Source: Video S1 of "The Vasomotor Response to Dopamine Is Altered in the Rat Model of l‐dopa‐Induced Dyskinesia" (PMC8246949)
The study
The authors lesion dopamine neurons on one side of the rat brain with 6-OHDA, give L-dopa or saline for 22 days, and compare dyskinetic (LID), non-dyskinetic and control animals. One day after the last injection they cut striatal brain slices and film arterioles while dopamine is applied.

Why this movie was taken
It is an example recording of one arteriole in a striatal slice. It is a single greyscale panel of Dodt gradient contrast imaging, with no fluorescent marker; the edge of the lumen can be seen beneath the smooth muscle layer. In the protocol, slices receive artificial cerebrospinal fluid for 2 min as baseline, then 500 nM dopamine. The printed clock runs from 00:00 to 04:57 (apparently min:s, about 3 s per frame over 100 frames). Scale bar 50 µm. Unsure: the animal's group (the paper's example images come from LID rats), the brain side, and whether the clip includes the whole baseline.

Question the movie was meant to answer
Does the width of the arteriole lumen change when dopamine is perfused, and if so when, where along the vessel and in which direction?

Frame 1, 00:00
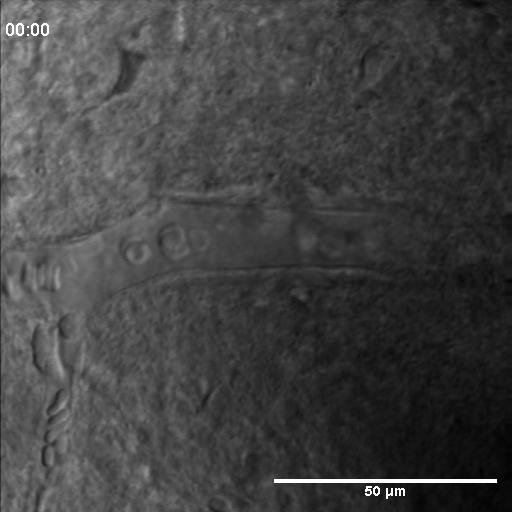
This is a striatal arteriole opening into a branch point, with brain tissue packed around it. Endothelial cells line the lumen, and smooth muscle cells wrapped around them set its width: in general, rising calcium in the muscle contracts it and narrows the vessel, while signals such as nitric oxide or cAMP relax it. Neurons and astrocytes, whose processes and endfeet reach the wall, also influence that tone. From other work, dopamine can act on D1-like and D2-like receptors in vessels and neighbouring cells, and can constrict or dilate depending on receptor and vessel. The experiment asks which response wins here, in tissue that may have been altered by dopamine loss and L-dopa.

At the start the arteriole is open, its two inner wall edges running nearly parallel about 12–14 µm apart and flaring toward the junction. A few round cells about 6 µm across, probably red blood cells, sit in the lumen, while more are stacked in the narrow side branch, probably a capillary. A cut slice has no blood pressure or normal flow, so these are probably trapped, and the wall may hold little resting tone, which would leave more room to constrict than dilate. This frame is the reference width; it cannot show whether dopamine has arrived.

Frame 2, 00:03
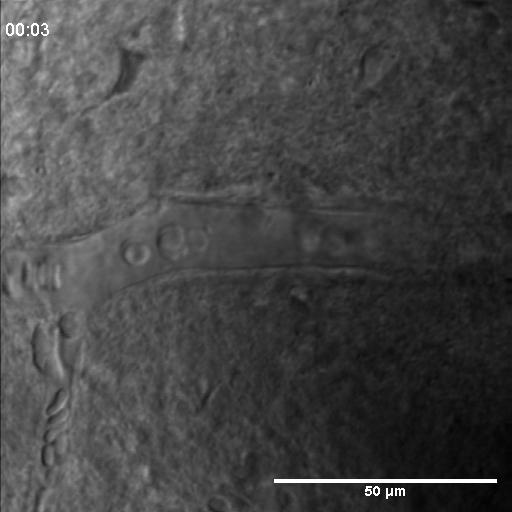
The arteriole's smooth muscle is holding its tone steady: both inner wall edges keep their positions over these 3 s, so the lumen stays about 12–13 µm wide along the straight segment and just as flared at the branch point. That is what a resting baseline should look like. It doesn't show that the vessel is unresponsive, because a bath-applied drug needs time to reach the wall through the tissue, and muscle contraction usually develops over seconds or longer.

The loose cells inside the arteriole do rock and shift by roughly a micron or less, while the cells packed in the narrow branch hardly move. They go nowhere as a group, which supports the earlier reading that they are trapped in nearly still fluid without flow. Small currents or thermal jostling probably account for the motion, so their movement alone should not be taken as a sign of constriction.

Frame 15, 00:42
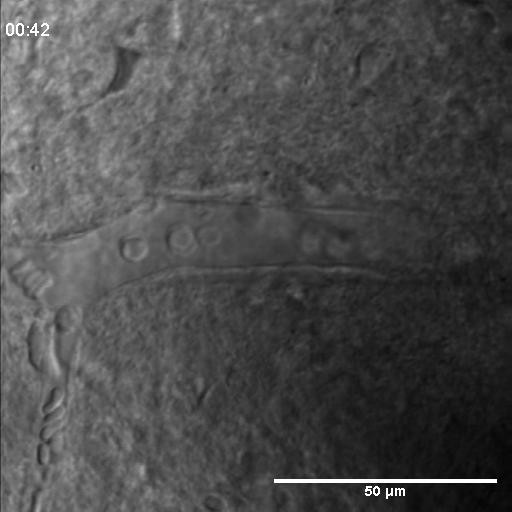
The arteriole's smooth muscle is still holding its tone at 42 s. The inner wall edges stay about 13–14 µm apart along the straight segment, within 0.3 µm of the first frame at most points, so no clear constriction or dilation has begun. The surrounding tissue, including a neighbouring cell body and the narrow branch, has slid by roughly 1 µm. That is probably slice drift, and it sets the limit for calling any small wall movement a response. If this is the baseline period, a flat width is expected; if dopamine is already in the bath, it has not yet changed muscle tone measurably.

The stack of probable red cells at the junction tilts from upright to diagonal within about 20–30 s, then largely keeps that pose. Its discs turn together, as cells stuck face to face in a rouleau would. Farther along, the loose cells begin to share a direction: the one nearest the junction stays put, the next two move about 2–3 µm away from it relative to the tissue, and the most distant group shifts about 1 µm the same way. The rounded cell in the neck of the side branch also rises about 1 µm toward the arteriole. The luminal fluid is probably creeping slowly rather than merely jostling, though far too slowly for restored blood flow, and no wall segment is visibly squeezing it.

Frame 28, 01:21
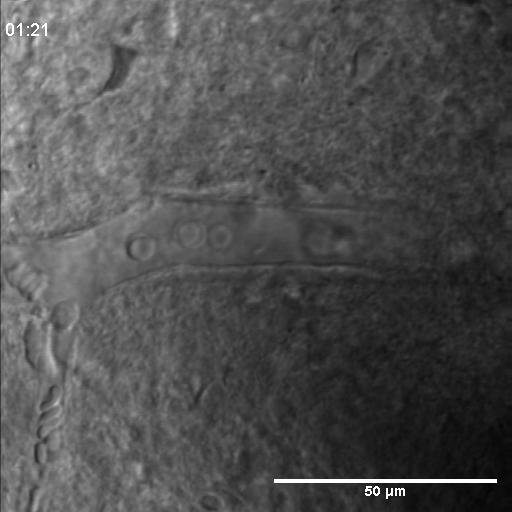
The arteriole's smooth muscle shows no clear change in tone through 01:21. The lumen remains about 13–14 µm wide along the straight segment, within a quarter of a micron of its baseline at most points. Both walls shift together with the neighbouring cell body and the packed side branch by just under 1 µm, so the slice is still creeping. Two minutes of baseline would make this expected, but the clip's dopamine start time is uncertain.

The loose probable red cells now move as a group: the three near the branch point, including the nearest, which had stayed put until 00:42, travel about 2–3 µm away from it relative to the tissue, and the more distant pair goes the same way. The luminal fluid is probably creeping along the vessel, pushed by weak pressure differences from bath flow or slight tissue movement. A constriction out of view could also displace it, but no visible wall segment is clearly squeezing inward. The cells packed in the side branch only follow the tissue, the rounded cell at its mouth barely moves, and the junction stack shifts by a micron or so, so this is not restored blood flow.

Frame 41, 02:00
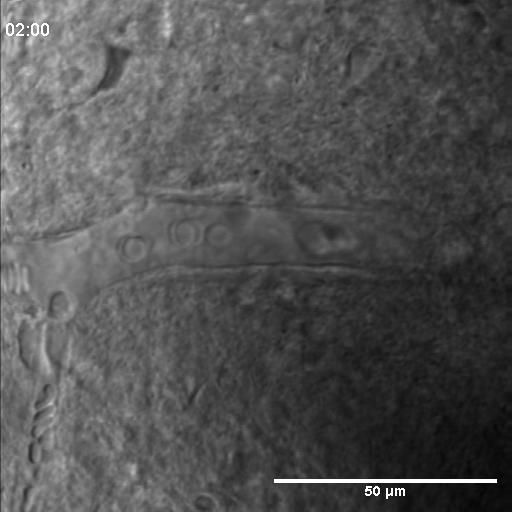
The arteriole's smooth muscle shows no abrupt change in tone through 02:00. Its lumen stays about 13–14 µm wide. The end of the straight segment next to the junction is about 0.3 µm narrower than at the start, which is too small to call a response while the slice drifts more than 1 µm. If the clip includes the full protocol baseline, dopamine starts only about now and these two minutes are the control. If dopamine arrived earlier, it has not yet moved the wall clearly.

The probable red-cell stack turns back upright by about 01:42 and then stays so, so its diagonal pose was a temporary rotation of loosely held cells. Once upright it slides about 1.5 µm outward, away from the loose cells. The rounded cell at the mouth of the side branch rises about 2 µm into the arteriole, mostly after 01:33. The cells packed below only follow the drifting tissue, so a squeeze by the branch wall is not evident. The two loose cells nearest the junction now stay almost still, while the third moves another micron or so away from it, so the creep has slowed but not stopped. Motion outward on both sides, with a cell lifting between them, would fit a trickle of fluid from the side branch, although a weak local eddy remains possible.

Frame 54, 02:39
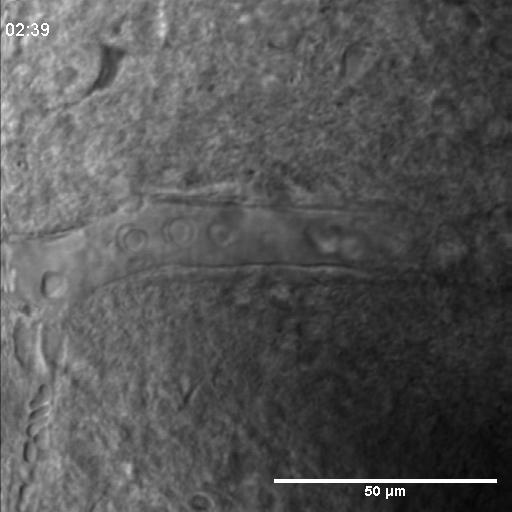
The arteriole's smooth muscle shows no measurable response by 02:39: the lumen is still about 13–14 µm wide along the straight segment. If the full baseline is included, dopamine has been flowing for only some 40 s and may barely have reached the wall through the tissue.

The clear change is in the lumen. The rounded cell, probably a red cell, stays at the side-branch mouth until about 02:18, then speeds up, rising roughly 5 µm and coming free in the arteriole. The branch neck keeps its width and the cells packed below stay with the tissue, so no visible contraction pushes it out. Fluid leaking past the packed cells is now as plausible as the eddy I suggested, as is pericyte tightening out of view. Its rise began before 02:00, so dopamine need not be the cause. Meanwhile the stack slips about 1–2 µm outward while some loose cells drift the other way, consistent with weak, uneven currents rather than restored flow.

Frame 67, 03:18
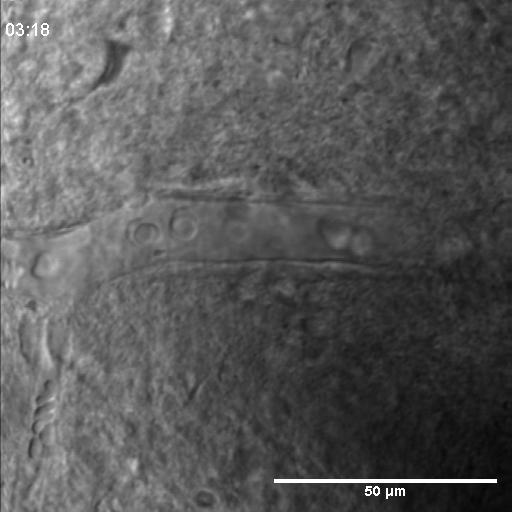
The arteriole's smooth muscle still shows no abrupt tone change at 03:18, even through a mechanical disturbance. Between 02:39 and 02:51 the whole slice, which had been creeping one way along the vessel axis, jerks back by about 1.2 µm and then settles; both walls and the neighbouring tissue move together, so this is not vasomotion. A change in bath flow or a nudge to the stage could cause it, but the clip does not show which. The lumen stays about 13–14 µm wide, with the end next to the junction roughly 0.5 µm narrower than at the start. If the full baseline is included, dopamine has been flowing for about 78 s. The absence of a sharp response could mean slow delivery through the slice, opposing receptor effects, or a vessel with little responsive tone.

The freed cell keeps rising until about 02:51, then turns and drifts 2–3 µm along the arteriole toward the junction stack. The turn coincides with the end of the jerk, so moving bath or tissue may have pushed the fluid, although its exit had begun earlier. On the other side of the side-branch mouth most loose cells move about 1–2.5 µm the opposite way, one merely follows the tissue, and the third dims as it goes. This divergence would fit a trickle entering from the side branch and splitting, but the cells packed there stay put, so other local currents remain possible.

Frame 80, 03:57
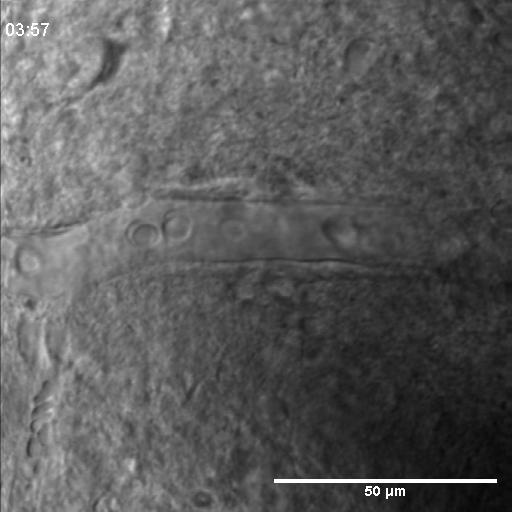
The arteriole's smooth muscle still shows no abrupt response at 03:57. Both walls move with the neighbouring cell body by only about 0.5 µm, and the middle of the straight segment remains about 13 µm wide. Its end next to the junction is now roughly 0.6–0.7 µm narrower than at 00:00, but this has built up slowly since before 02:00 instead of starting at one moment, and a slow focus change could mimic it by moving the image plane off the vessel's mid-depth. If the full baseline is included, dopamine has been flowing for nearly two minutes, so delivery delay alone is becoming a weaker explanation for the lack of a sharp response. Little resting tone would hide a dilation but not a constriction.

The freed cell, probably a red cell, travels another 3–4 µm along the arteriole toward the junction stack, mostly by about 03:35, then nearly stalls. Only a sliver of the stack is still visible at the edge of the field, so it has mostly slipped outward. On the other side, the two nearest loose cells only jitter within about 1 µm. Farther along, the distant pair moves about 2 µm more away from the junction while one of the two fades, probably by moving in depth. The outward creep has therefore paused close to the junction but not farther along the vessel.

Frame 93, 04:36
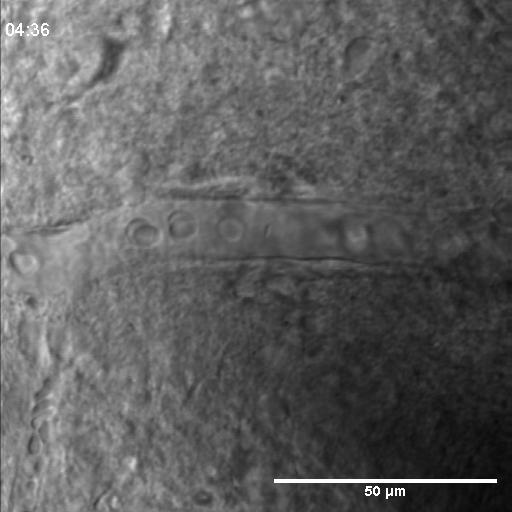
The arteriole's smooth muscle has not responded abruptly by 04:36. Both inner wall edges rise with the tissue by less than 0.5 µm, and the middle of the straight segment stays about 13 µm wide. The end next to the junction has continued its slow narrowing and is now about 0.7–0.9 µm slimmer than at 00:00. A weak, gradual tightening is possible, but slow defocus would look similar, and the blurred lower lip of the flare shows that the image plane has shifted. If the full baseline is included, dopamine has been in the bath for about 2.5 min. That makes a strong, rapid constriction of this segment unlikely, while a dilation could still be hidden by low resting tone.

The probable red cells keep moving individually near the junction. The freed cell tilts and jitters within about 1 µm, the last edge of the old stack slips out of the field by about 04:20, and the two loose cells nearest the junction separate by roughly 1–2 µm. A faint cell beyond them sharpens almost in place, through movement in depth or the focus change. The most distant cell turns and shifts about 3 µm farther from the junction, so the slow outward creep persists there. Weak fluid motion explains this better than a squeeze, since the wall beside that cell changes little.

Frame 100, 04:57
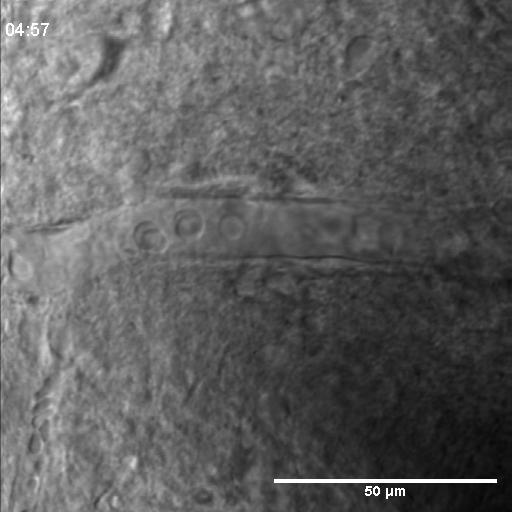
The arteriole's smooth muscle ends the recording without an abrupt change in tone. At 04:57 the wall edges have moved with the tissue by less than 0.5 µm since 04:36, and the middle of the straight segment is still about 13 µm wide, within 0.2 µm of its starting width. Next to the junction the lumen measures about 13.5 µm, roughly 0.8–1 µm (6–7%) less than at 00:00, and the distant end has lost about 0.2–0.4 µm. This narrowing has been slow and nearly steady, without an onset that could mark dopamine's arrival. A slow contraction and an image plane slipping about 2.5 µm off the vessel's mid-depth would look alike. If the full baseline is included, dopamine has been in the bath for nearly 3 min; low resting tone could still mask dilation, and a later response would be missed.

The two probable red cells nearest the junction drift away from it together by about 1 µm, while the next one follows the tissue. The most distant cell moves about 2 µm farther the same way, continuing its slow creep. The freed cell slips about 1.5 µm back toward the side-branch mouth, with its dark rim now standing upright beside it. Weak fluid motion remains the best explanation for these cells.

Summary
This arteriole's lumen is set by smooth muscle around the endothelium. Calcium in the muscle narrows it and relaxing signals widen it, with input from neighbouring neurons and astrocytes. Over 4 min 57 s the vessel showed no abrupt change in width. The middle of the straight segment ended within 0.2 µm of its starting 13–14 µm, while the end next to the junction narrowed slowly by 0.8–1 µm. The slice crept about 4 µm along the vessel axis by 02:39, jerked back about 1.2 µm by 02:51, then moved little.

The luminal contents moved much more. A stack of probable red cells at the junction tilted by 00:42, was upright by 01:42, then slid outward and left the field by about 04:20. A rounded cell, probably a red cell, rose from the side-branch mouth, was free by 02:39 and drifted toward the stack. Loose cells on the other side crept away from the junction: the nearest two about 6 µm, the third about 10 µm, and the most distant more than 10 µm. This is a few micrometres per minute, far from restored flow. A slow focus change also blurred the lower lip of the flare and the packed branch cells by 03:57–04:57.

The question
This movie answers it partly. There was no dilation, and no constriction with a clear onset. Next to the junction the lumen fell steadily from about 14.4 to 13.5 µm (6–7%), but this began before 02:00, when the protocol's dopamine would start, and did not clearly accelerate afterwards. A change of image plane could produce it. The paper's other brightfield recording, whose treatment I cannot tell, shows a lumen that widens by up to about 1 µm, so changes this small need averaging over vessels.

Whether this is a null response to dopamine remains open, because the clip does not mark drug arrival. Slow delivery, opposing receptor effects or missing tone remain possible: in unpressurised slices arterioles lack intrinsic tone and are relatively dilated, which favours constriction over dilation (PMC3410924). In living dyskinetic rats L-dopa raises blood flow at the border of the striatum and globus pallidus (PMC5700135), so a dilation might be expected and would be hard to see here. One vessel cannot speak for LID animals.

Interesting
1. Smooth oval bodies flank the side-branch neck. They could be endothelial or mural-cell nuclei, perhaps at a contractile sphincter like those described where cortical arterioles give off capillaries (PMC6971292). Confidence is low; the neck did not visibly tighten. Staining for smooth muscle actin, PDGFRβ and an endothelial marker would identify them, and a thromboxane agonist would test contractility.

2. Cells on both sides of the junction move apart while the rounded cell leaves the branch mouth and the cells packed below stay put. Fluid leaking past the plug and splitting would fit best, but bath currents, the slow narrowing near the junction or pericyte tightening out of view could contribute. I am confident of the movement, not of the cause; it began before 02:00. Tracer beads, stopped bath flow and pericyte calcium imaging would separate these.

3. A dark, angular cell profile with a process lies against a paler, rounded cell body near the vessel. It may be a shrunken, stressed neuron or a glial cell beside a neuron. Confidence is low. A viability dye with neuronal and glial markers would identify it and show whether slice health might limit vessel tone.

